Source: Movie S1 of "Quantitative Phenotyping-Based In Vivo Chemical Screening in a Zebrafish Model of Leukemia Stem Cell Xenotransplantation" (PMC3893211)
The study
The authors transplant human chronic myelogenous leukemia K562 cells, sorted by aldehyde dehydrogenase activity (ALDH+ or ALDH-), into young zebrafish and image the fish in 96-well plates to test candidate drugs against leukemia stem cells.

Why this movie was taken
It documents the transplantation method. Zebrafish at 48 hours post-fertilization are dechorionated, anaesthetised and arrayed on a holding sheet; a fine glass needle is used to inject 100-200 cells into the avascular region of the yolk sac. The study used transparent nacre/rose/fli1:egfp fish, in which EGFP (green) labels blood vessels; the K562 cells express the fluorescent protein Kusabira-orange. The first frame is a transmitted-light view and the last a dark view with green fluorescence, each of one fish. Scale bar 2.0 mm. No clock is printed and the frame interval is not stated. The caption does not say which cell population is used or whether the film is edited.

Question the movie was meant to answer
How is the transplantation carried out, and what can be seen of the fish and the injected material in each imaging mode?

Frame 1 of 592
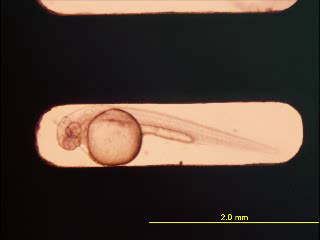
The system is a zebrafish host about two days old, about to receive human leukemia cells. Its yolk is a lipid-rich store enclosed by the yolk syncytial layer, which passes nutrients to the embryo. By this age the heart normally drives blood through the trunk and across part of the yolk surface. Injecting into a vessel-free part of the yolk should avoid bleeding and direct delivery into the circulation. From other work, adaptive immunity is still immature at this stage, so human K562 cells are not promptly rejected. The procedure tests whether a small cell dose can be placed reproducibly in many fish, ready for drug screening.

The host now appears intact and uninjected: no needle is present, and the large yolk ball has a smooth, unbroken outline. The embryo, roughly 2.6 mm long, lies on its side in one slot of the holding sheet, free of its chorion, with its yolk accessible. Eyes, ear vesicle, yolk extension and tapering tail are recognisable because its tissues are nearly pigment-free. Even the eyes look pale, although nacre alone normally spares eye pigment, so something else has probably reduced it. Transmitted light reveals neither EGFP-labelled vessels nor Kusabira-orange cells, and one still cannot show heartbeat or blood flow.

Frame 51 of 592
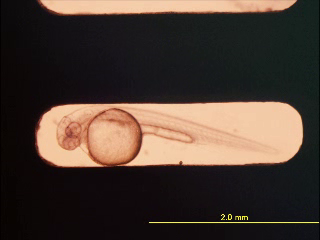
The embryo's heart is beating while its body stays still and uninjected. In the gap between the head and the front of the yolk, where the heart lies, the tissue brightens and darkens rhythmically, about once every 17 frames, while the eye and the rear of the yolk change little. The host is therefore alive and the footage is live, not a held still. Its trunk neither coils nor flicks, and its head, yolk and tail tip hold their positions, whereas unanaesthetised two-day-old fish often twitch spontaneously.

A beating heart in a motionless body fits the anaesthesia described for the method. If the drug is tricaine, the usual choice, standard doses silence mainly neural sodium channels, so the fish stops swimming although its muscle can still contract when stimulated directly (PMC4121177).

The yolk keeps its taut, round outline with no dent or leak, so its surface layers have not been breached, and no needle has entered the slot. A thin membrane, probably the pericardial wall, bridges the lower head and the front of the yolk. Blood flow itself cannot be resolved at this scale.

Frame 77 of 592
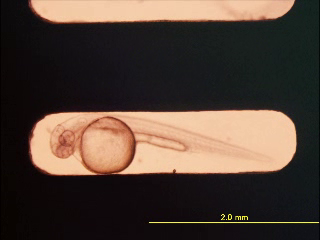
The embryo makes no swimming movement of its own; it is carried passively as the operator shifts the holding sheet. Head, yolk and tail tip travel together with the slot walls, and the tail stays straight with no bend or flick. With the heart already seen beating, this stillness points to suppressed swimming, although such a gentle shift is a weaker stimulus than touch and might not provoke an escape even in an unanaesthetised fish.

The slot is only slightly wider than the roughly 0.65 mm yolk, so its walls probably help to keep the fish from rolling or sliding when the needle pushes on it. The yolk remains round and unbroken, and no needle or graft is visible. The operator is probably positioning the fish for injection.

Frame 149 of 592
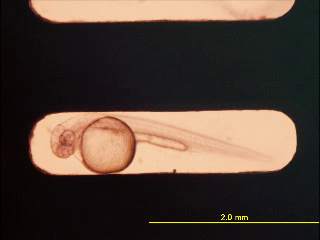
The embryo's heart keeps beating while the rest of the body stays quiet and uninjected. The rhythmic flicker between head and yolk repeats about every 17-18 frames, the pace seen earlier, so roughly four beats pass in this interval. The tail neither bends nor flicks, and head, yolk and tail keep the same positions relative to one another. A steady heart with no swimming fits anaesthesia deep enough to quiet the motor nerves but not to stop the heart, although nothing has yet touched the fish to test its escape response.

At two days zebrafish hearts beat about 137 times a minute near 28 °C (PMC13262856); if this one is similar or somewhat slower, four beats last about two seconds. That is an estimate, since no clock is shown.

The yolk ball and its rod-like extension keep their smooth outlines, so the enclosing layers still contain the yolk, with no sign of puncture, leakage or collapse. The yolk rests close to one slot wall, which could brace it when the needle pushes. No needle or injected cells are visible, and blood flow still cannot be judged.

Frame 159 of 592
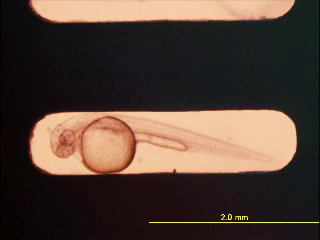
The host did not visibly change: it remains quiet and uninjected, with head, yolk and tail tip holding their positions and the trunk still straight. A passing dimming of the light around the tail brought no flick and left no change in the tissue, so it was not a response by the fish. It could be an out-of-focus tool or hand crossing the light path, but no needle can be identified.

The yolk's enclosing layers are still intact, since the ball and its extension keep their smooth outlines with no dent or leak. The fish therefore still shows only the pre-injection state. Its stillness fits anaesthesia, but the interval is too short and free of contact to strengthen that reading.

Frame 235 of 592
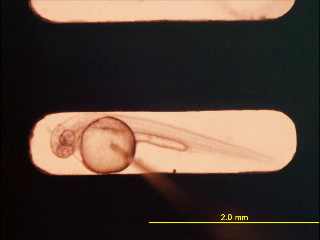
The host is still intact, but the injection needle is now being lowered over its yolk. The glass shaft sharpens from a broad haze into a narrow shadow whose tip overlies the middle of the yolk ball, approaching from the belly side behind the head, beneath the yolk extension. The yolk keeps its taut circle with no dimple where the shaft crosses it. The thin epidermis and yolk syncytial layer would probably indent before giving way, so the needle, still out of focus, is most likely above the yolk rather than inside it, though an indentation directly along the line of sight would be hard to see.

This approach avoids the trunk and heart. At this age the main yolk-surface flow normally runs through the common cardinal veins toward the heart, so the operator is probably aiming for vessel-poor yolk; without EGFP this cannot be confirmed. The fish does not flinch, but contact is unproven, so its escape response remains untested. No K562 cells are visible. The earlier dimming may have been this tool arriving.

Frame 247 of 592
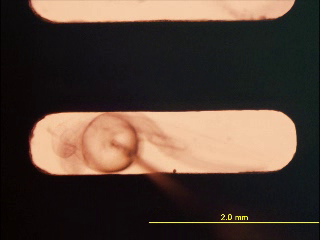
The needle now seems to be pressing on the yolk, and the host's body swings and bends around it. After a short lull in which the tip only sharpens, head and tail both swing toward the belly side while the slot edges stay crisp, so the fish itself has moved rather than the sheet or the focus. The picture overlays the old, straight pose on a new one in which the trunk arches over the yolk and the tail curves until it lies along the belly-side wall. A bright patch bordered by shadow appears around the tip, probably light bent by a dimple in the yolk surface. The epidermis and yolk syncytial layer, over fluid yolk under slight pressure, would be expected to stretch before tearing.

The body was straight before this moment, so the bend is new. Rigid rocking in the plane of view would send head and tail in opposite directions, so either the fish rolled and its tail was bent by drag or by the wall, or it flinched because anaesthesia was incomplete. The movement appears within a single refreshed image, so these cannot be told apart.

The yolk bulges slightly but does not collapse or leak, so puncture is likely near but unproven, and no K562 cells are visible.

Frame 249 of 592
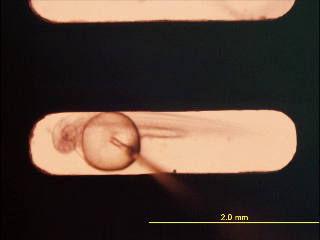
The host has swung back from its bent pose but not to where it started, and the needle may now be through the yolk's covering. In one refreshed image the ghosted head and trunk become single and the tail leaves the belly-side wall. The yolk extension now lies nearly level, about 10° from its earlier slant, and the trailing tail is blurred, so the body has turned or tilted about the impaled or indented yolk. A return this fast could be elastic rebound or the second half of a brief flinch; it favours neither.

The tip now shows two crisp walls near the middle of the yolk outline. Where the shaft crosses the rear, belly-side margin the yolk edge is drawn out and a dark pucker sits against it, while part of the bright patch beside the shaft persists. The epidermis and yolk syncytial layer may have given way and be gathered around the glass, or may still be deeply indented ahead of it; the view along the needle does not settle which.

The yolk stays full and no leak is seen. No K562 cells can be seen leaving the tip, so delivery is not yet shown.

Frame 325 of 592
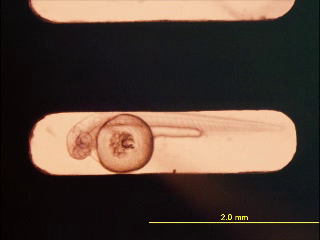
The needle has delivered its load, and the host now holds an injected deposit inside its yolk. The drawn-in margin around the shaft first relaxes to a small notch. As the needle is drawn back, the yolk rides with it by roughly 0.1 mm and the tip stays near the yolk's centre, so the covering probably grips the glass. Then a lobed dark mass appears around the tip in a single refreshed image, already close to 0.3 mm across, as expected for one brief pressure pulse. The tip rests in it for a few images before the needle leaves without it. This confirms the puncture.

The mass is probably K562 cells plus carrier medium, because 100-200 cells packed tightly should occupy less space. Its darkness reflects scattering where watery fluid and cells meet lipid-rich yolk, so cell number and Kusabira-orange remain unread.

The yolk stays taut and round without visible leakage, suggesting that its covering closed rapidly around the wound. Head and trunk tilt with the shaft and level out on release, with no repeated swimming strokes, which fits passive movement under anaesthesia. The dark mark at the entry slides along the shaft, from about 0.3 to 0.5 mm behind the tip, so it is neither a fixed entry pucker nor dirt stuck to one place on the glass; it may be the water surface around the shaft.

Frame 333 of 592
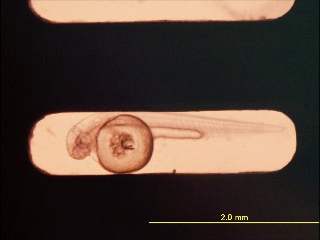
The host is holding its graft unaided now that the needle is clear, the last haze of the retreating tool having gone. The fish sinks slightly and gradually, its belly side settling against the slot wall and its yolk extension drifting the same way. The tail does not beat, so this looks like passive settling after release rather than swimming, consistent with continued anaesthesia.

The lobed deposit keeps its size and place inside the yolk. Viscous, lipid-rich yolk probably slows mixing with the injected suspension. Only the darkest, forked part, on the side from which the needle withdrew, closes up a little. It may be the needle track or a fold relaxing as yolk flows back, though a slight roll of the fish could change its appearance similarly.

The yolk stays full with no visible outflow, which supports rapid sealing but does not show that the wound has healed. Transmitted light still cannot identify K562 cells within the deposit or show whether they are alive.

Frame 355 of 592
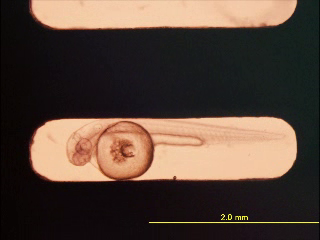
The host carries its graft through a mechanical jolt without responding. The holding sheet is moved abruptly back and forth, and head, yolk and tail travel with the slot and come to rest in nearly the same pose, the trunk still straight and the yolk still against the belly-side wall. This is a stronger stimulus than the earlier gentle shift, so the lack of swimming supports continued anaesthesia, although motion blur could hide a brief flick.

The deposit stays in the middle of the yolk at roughly the same size, with no spreading or leakage. Viscous yolk probably resists flow, and the covering has held its seal under shaking as well as at rest. Only the dark fork changes, into a curved hook. The two eyes also look a little more distinct, so a slight roll or focus change could explain this as well as yolk creeping into the needle track. K562 number and viability remain unreadable.

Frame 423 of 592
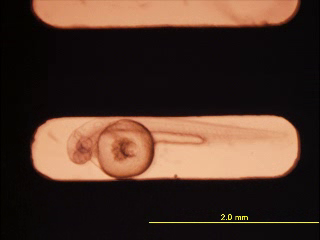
The host goes on holding its graft with its heart still beating. The rhythmic flicker between head and yolk returns clearly after the jolt, about once every 17 frames, the same pace as before the needle came. Puncture and injection have therefore not stopped or obviously slowed the heart over this short time. The trunk stays straight, the yolk rests against the belly-side slot wall, and no swimming follows either the refocusing or the late dimming of the light around it. This fits continued anaesthesia, though a light change is only a weak test of it.

The deposit keeps its size, roughly 0.3 mm, and its central place in the yolk. The curved hook inside it also persists, which weakens the idea that yolk was steadily flowing back into a needle track; any such closure either stopped early or was largely an effect of roll and focus. The softer lobes at the end reflect defocus, since the tail blurs too, so they do not show cells dispersing. The yolk remains full and its covering shows no leak.

The operator has probably begun darkening the view for fluorescence, but neither EGFP-labelled vessels nor Kusabira-orange cells can be read yet.

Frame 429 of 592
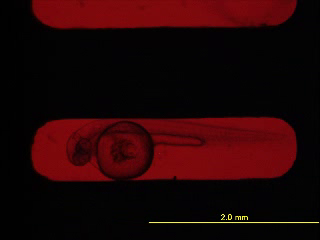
The host continues to hold its graft with no visible biological change; what changes is how it is lit. The view falls almost to black and then brightens through what is probably the Kusabira-orange filter. The cell-free medium in both slots glows evenly while the fish stays a silhouette, so this light is mostly transmitted lamp light, not emission from K562 cells.

The deposit, still roughly 0.3 mm across and central in the yolk, absorbs or scatters this light instead of outshining it. Any Kusabira-orange emission would be swamped, so the frame gives no evidence for or against labelled, living cells. Its lobes look crisp again and the hook persists, supporting the reading that their earlier softness was defocus, not dispersal.

The yolk remains full and the trunk straight, with no swimming as the light changes. A pinpoint about 12 µm wide shows in the medium behind the yolk. K562 cells average about 16 µm (PMC10456395), so size alone does not exclude an escaped cell, but the point is lit before the graft itself shows any emission and is therefore not good evidence of leakage.

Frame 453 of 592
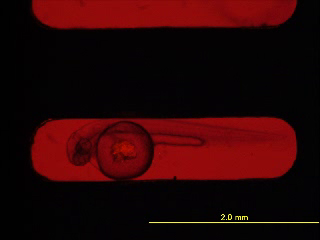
The deposit now shows itself to be the leukemia graft: its K562 cells emit Kusabira-orange from inside the yolk. The signal appears within a few frames, then holds steady, so excitation light has probably just reached protein the cells already carried; synthesis and maturation of new fluorophore would take far longer. This confirms the earlier guess that the dark mass contained cells.

The glow is patchy and fills an area about 0.25 mm across, while some lobes on its belly side stay dark. Those lobes are probably carrier medium or disturbed yolk, though cells there could be out of focus or shaded. Individual cells merge, so neither the dose nor ALDH status can be read, and emission alone does not prove the cells are alive.

The graft neither spreads nor leaves the yolk, and the fish stays still. Transmitted light still outlines the host and brightens late, so faint stray cells could be missed. The pinpoint behind the yolk preceded this excitation and remains unidentified.

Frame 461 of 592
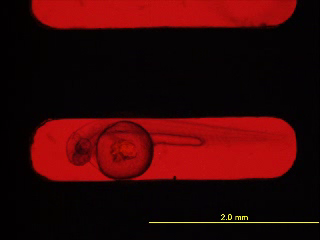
The graft stays in place with no visible biological change; brighter transmitted light now competes with its emission. The medium in both slots brightens early and then levels off. Kusabira-orange from the K562 cells stands out less against it, so this is lost contrast, not evidence of bleaching, cell death or cells leaving.

The signal that survives lies mainly in the tailward part of the deposit, while its headward and belly-side lobes look dark. Cells are probably packed most densely in the tailward part, with thinner or deeper cells swamped elsewhere, although a small focus change could also shift the balance. The dark lobes therefore cannot be called cell-free.

The deposit keeps its size and central place, which fits viscous yolk holding the cells where they were released. The yolk remains full and the trunk and tail straight, with no swimming. No emission is seen along the trunk or tail, but against this background a few stray cells would be missed.

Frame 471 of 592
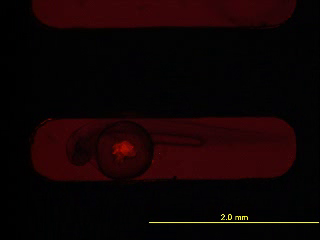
The K562 graft has not visibly changed; as transmitted light falls, its Kusabira-orange emission stands out again from the darkening yolk. This supports the earlier reading that the cells had been masked by background rather than lost or bleached. The glow now extends into the headward lobes and, more weakly, the belly side, across roughly 0.25-0.3 mm. This corrects the suggestion that the dark lobes were mainly carrier medium: labelled cells probably occupy much of the deposit, although scattered emission could enlarge its apparent area. The unevenness probably reflects cell packing and depth.

The graft stays compact and central in a full, round yolk, and the trunk stays straight with no swimming. A few faint specks now show at and just behind the yolk's rear, belly-side margin, near where the needle crossed. They could be a few cells carried out with the needle, but the slot edges also glint, so debris or scattered light is equally plausible. No emission is evident along the trunk or tail.

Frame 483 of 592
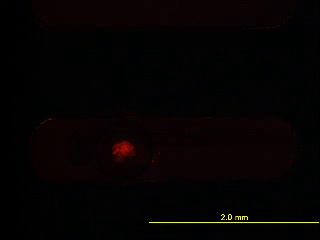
The K562 graft has not visibly changed, but its Kusabira-orange emission now stands almost alone. The transmitted light drops abruptly and then fades nearly to black, hiding the trunk and yolk extension, while the glow in the yolk persists with the same patchy shape. This shows that the signal comes from the labelled cells themselves and not from lamp light passing through the deposit. The steady emission gives no sign of rapid bleaching, though it still does not prove that the cells are alive.

The graft remains compact, about 0.25-0.3 mm across, with dimmer belly-side lobes that probably hold fewer or deeper cells. The surrounding yolk is very dim, so the host adds little autofluorescence here, and no emission is evident along the trunk or tail.

The specks at the yolk's rear, belly-side margin also persist, so they do not depend on transmitted light. They could be a few escaped cells, but slot edges glint too, so fluorescent debris or scattered excitation remains possible. Swimming can no longer be judged reliably.

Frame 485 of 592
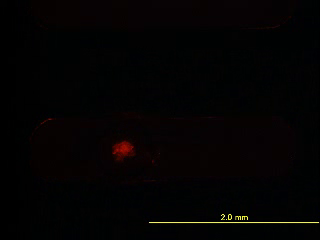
The K562 graft did not visibly change over these two frames. As the last transmitted light fades from the medium and the host's trunk disappears, the Kusabira-orange emission keeps its brightness and lobed outline, still about 0.25 mm across in the yolk. The signal therefore depends on the excitation light reaching the labelled cells, as the previous note concluded. The interval is too short to test whether the cells are alive, migrating or dividing.

The specks behind the yolk's rear, belly-side margin persist, but at least one looks paler than the graft, which would fit a scattering particle better than a K562 cell. It may be the pinpoint seen before excitation. The others could still be a few escaped cells, though slot edges also glint. No emission is evident along the now-hidden trunk or tail, so there is no sign of spread, but single dim cells could be missed at this magnification.

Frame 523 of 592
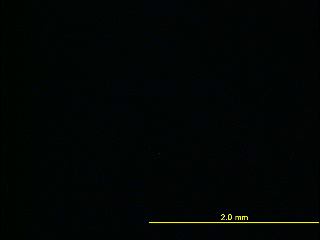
The K562 graft shows no biological change while it can be seen, then drops out of view because its excitation or filter is removed. As the last lamp light drains from the medium, Kusabira-orange emission keeps its lobed outline and place in the yolk through most of the interval, with no sign of bleaching or spread. It then vanishes within a few frames, together with the glints along the slot walls. Cell death or dispersal would not darken cells and plastic together, so the operator is probably changing to the EGFP filter. No fli1-driven EGFP in vessels is visible yet, and this dark frame says nothing about whether vessels are labelled.

In the near-dark view a very faint, diffuse patch can be made out between the graft and the yolk's rear, belly-side margin, on the side where the needle crossed. It could be a few deep or out-of-focus cells left along the needle track, or graft light reflected by the curved yolk surface.

One pale speck behind the yolk's rear margin persists, equally bright in every channel, after graft and glints have gone dark, as does another near the tail end of the slot. With little light left to scatter, both are probably camera artefacts, not K562 cells. The redder-emitting specks nearer the yolk disappear with the graft, so they could still be escaped cells, or glints of the same light.

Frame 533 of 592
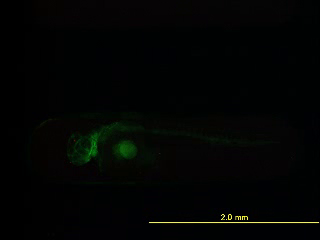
The host's endothelial cells now reveal the vessel network: fli1-driven EGFP, made long before, becomes visible within a couple of frames once its excitation arrives, then holds steady. Signal is strongest in a strip between the eye and the front of the yolk. The heart was seen beating there in transmitted light, so the strip probably includes its endothelial lining, the endocardium, beside vessels of the lower head. Vessels form a mesh around the eye, and a faint band continues along the trunk; individual intersegmental vessels are not resolved. EGFP marks vessel and heart walls, so it does not show blood flow directly.

A rounded glow about 0.25-0.3 mm across also fills the graft's site in the yolk. These are probably the K562 cells and not vessels: Kusabira-orange may leak through this filter, or, if cells were sorted with a green ALDH substrate, some dye may remain. Its rounder outline may be blur rather than cell movement. The yolk around it is almost dark, apart from a faint line along its front, possibly the common cardinal vein, and a very faint patch toward its rear, where a similar patch showed with Kusabira-orange. This supports injection into vessel-poor yolk.

The pale speck behind the yolk persists, unlike a labelled cell. Tiny red-emitting specks over the head could be debris or camera artefacts and do not establish spread.

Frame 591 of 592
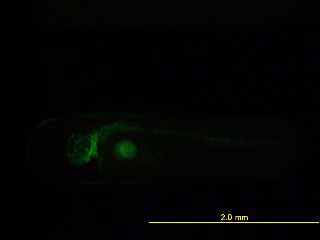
The host ends the film with its heart still beating and its graft in place. Just in front of the yolk, at the lower end of the bright EGFP strip, fli1-driven signal rises and falls by about a fifth roughly every 16 frames, while the graft's signal stays flat. This is probably the labelled endocardium moving with each beat, at the pace seen in transmitted light before and after injection. The host therefore survives the procedure at least this long. The beat makes circulation likely, but labelled walls still do not show blood moving.

Elsewhere EGFP holds steady in the vessel mesh around the eye and in the faint trunk band, with no sign of rapid bleaching. Head, trunk and tail stay in place, consistent with continued anaesthesia.

The graft's glow keeps its place in the yolk, with a rounded core of about 0.2 mm and a fainter headward shoulder. Its edge stays fairly sharp beside well-resolved head vessels, so blur alone probably did not round it. It overlaps most of the Kusabira-orange area, its centre offset by only about 0.02 mm, which suggests that both signals come largely from the same cells. Filter bleed-through or residual dye in or around the cells both remain possible.

The tiny specks over the head stay fixed, so they are not circulating cells. The film documents delivery into the yolk, but not survival, division or spread of the leukemia cells.

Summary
The host is a zebrafish about two days old, whose membrane-bound, lipid-rich yolk serves as a pocket for human leukemia cells. Its heart beats in front of the yolk about once every 17 frames while its body lies still in the slot (frames 1-242), which fits anaesthesia. The needle comes down over the yolk by frame 235. Around frame 247 head and tail swing belly-ward, the body bends and a dimple-like patch appears at the tip; by 249 the bend has reversed, leaving the fish in a new pose. Passive deflection and a brief flinch cannot be separated. The yolk then rides with the needle, and at 309 a lobed mass about 0.3 mm across appears at the tip in one step, confirming puncture; by 325 the needle has left it behind. The yolk stays full without visible leakage, and the deposit keeps its place through a jolt (355). The heart beats at an unchanged pace afterwards (361-397). Kusabira-orange emission, clear at 453 and standing almost alone by 483, identifies K562 cells in the deposit. fli1-driven EGFP shows head and trunk vessels and a beating heart wall to the end (533-591). The frame interval is unknown. The host survives the procedure; graft survival, division and spread were not shown.

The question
The movie answers this partly. Delivery is clear: needle approach (235), pressing and probable breach (247-249), release (309) and withdrawal (by 325), with the deposit retained (333-355). Transmitted light shows anatomy, heartbeat, needle and deposit but cannot identify K562 cells. Kusabira-orange shows a compact, patchy graft (453-485, best at 471 and 483) but not cell number, viability or ALDH status. EGFP shows vessels around the eye, in the head and along the trunk, and probably the pulsing endocardium (533-591), with almost none resolved over the yolk; this supports an avascular site, though vessels were imaged only after injection. The extra glow at the graft is unexplained. Dechorionation and anaesthetic dosing are not shown.

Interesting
First, the graft is lobed in Kusabira-orange (471) but has a rounded core under the EGFP filter (591). The two signals overlap closely, with centres about 0.02 mm apart, so they probably come largely from the same cells; only their outlines differ. The second signal may be bleed-through or residual ALDH-substrate dye in or around the cells. The overlap is fairly certain, the cause is not. Inject carrier alone, dye alone and unstained cells, then compare confocal spectra.

Second, the yolk shows no visible leak after puncture, even through the jolt. Rapid closure by epidermis or yolk syncytial layer, perhaps with actin contraction, is plausible; viscous yolk plugging the hole could look the same. I am moderately confident of retention but not of mechanism. Image membrane and actin reporters, and co-inject dextran to detect leaks.

Third, reddish specks by the yolk's rear margin vanish with the graft signal (471-523), and a faint diffuse patch lies between them and the graft in both fluorescence views. They might be cells left along the needle track or escaped, which would alter dose, but glints, debris or reflected graft light are equally likely. Confidence is low. Image at high magnification with a human nuclear marker and mock-injected controls.

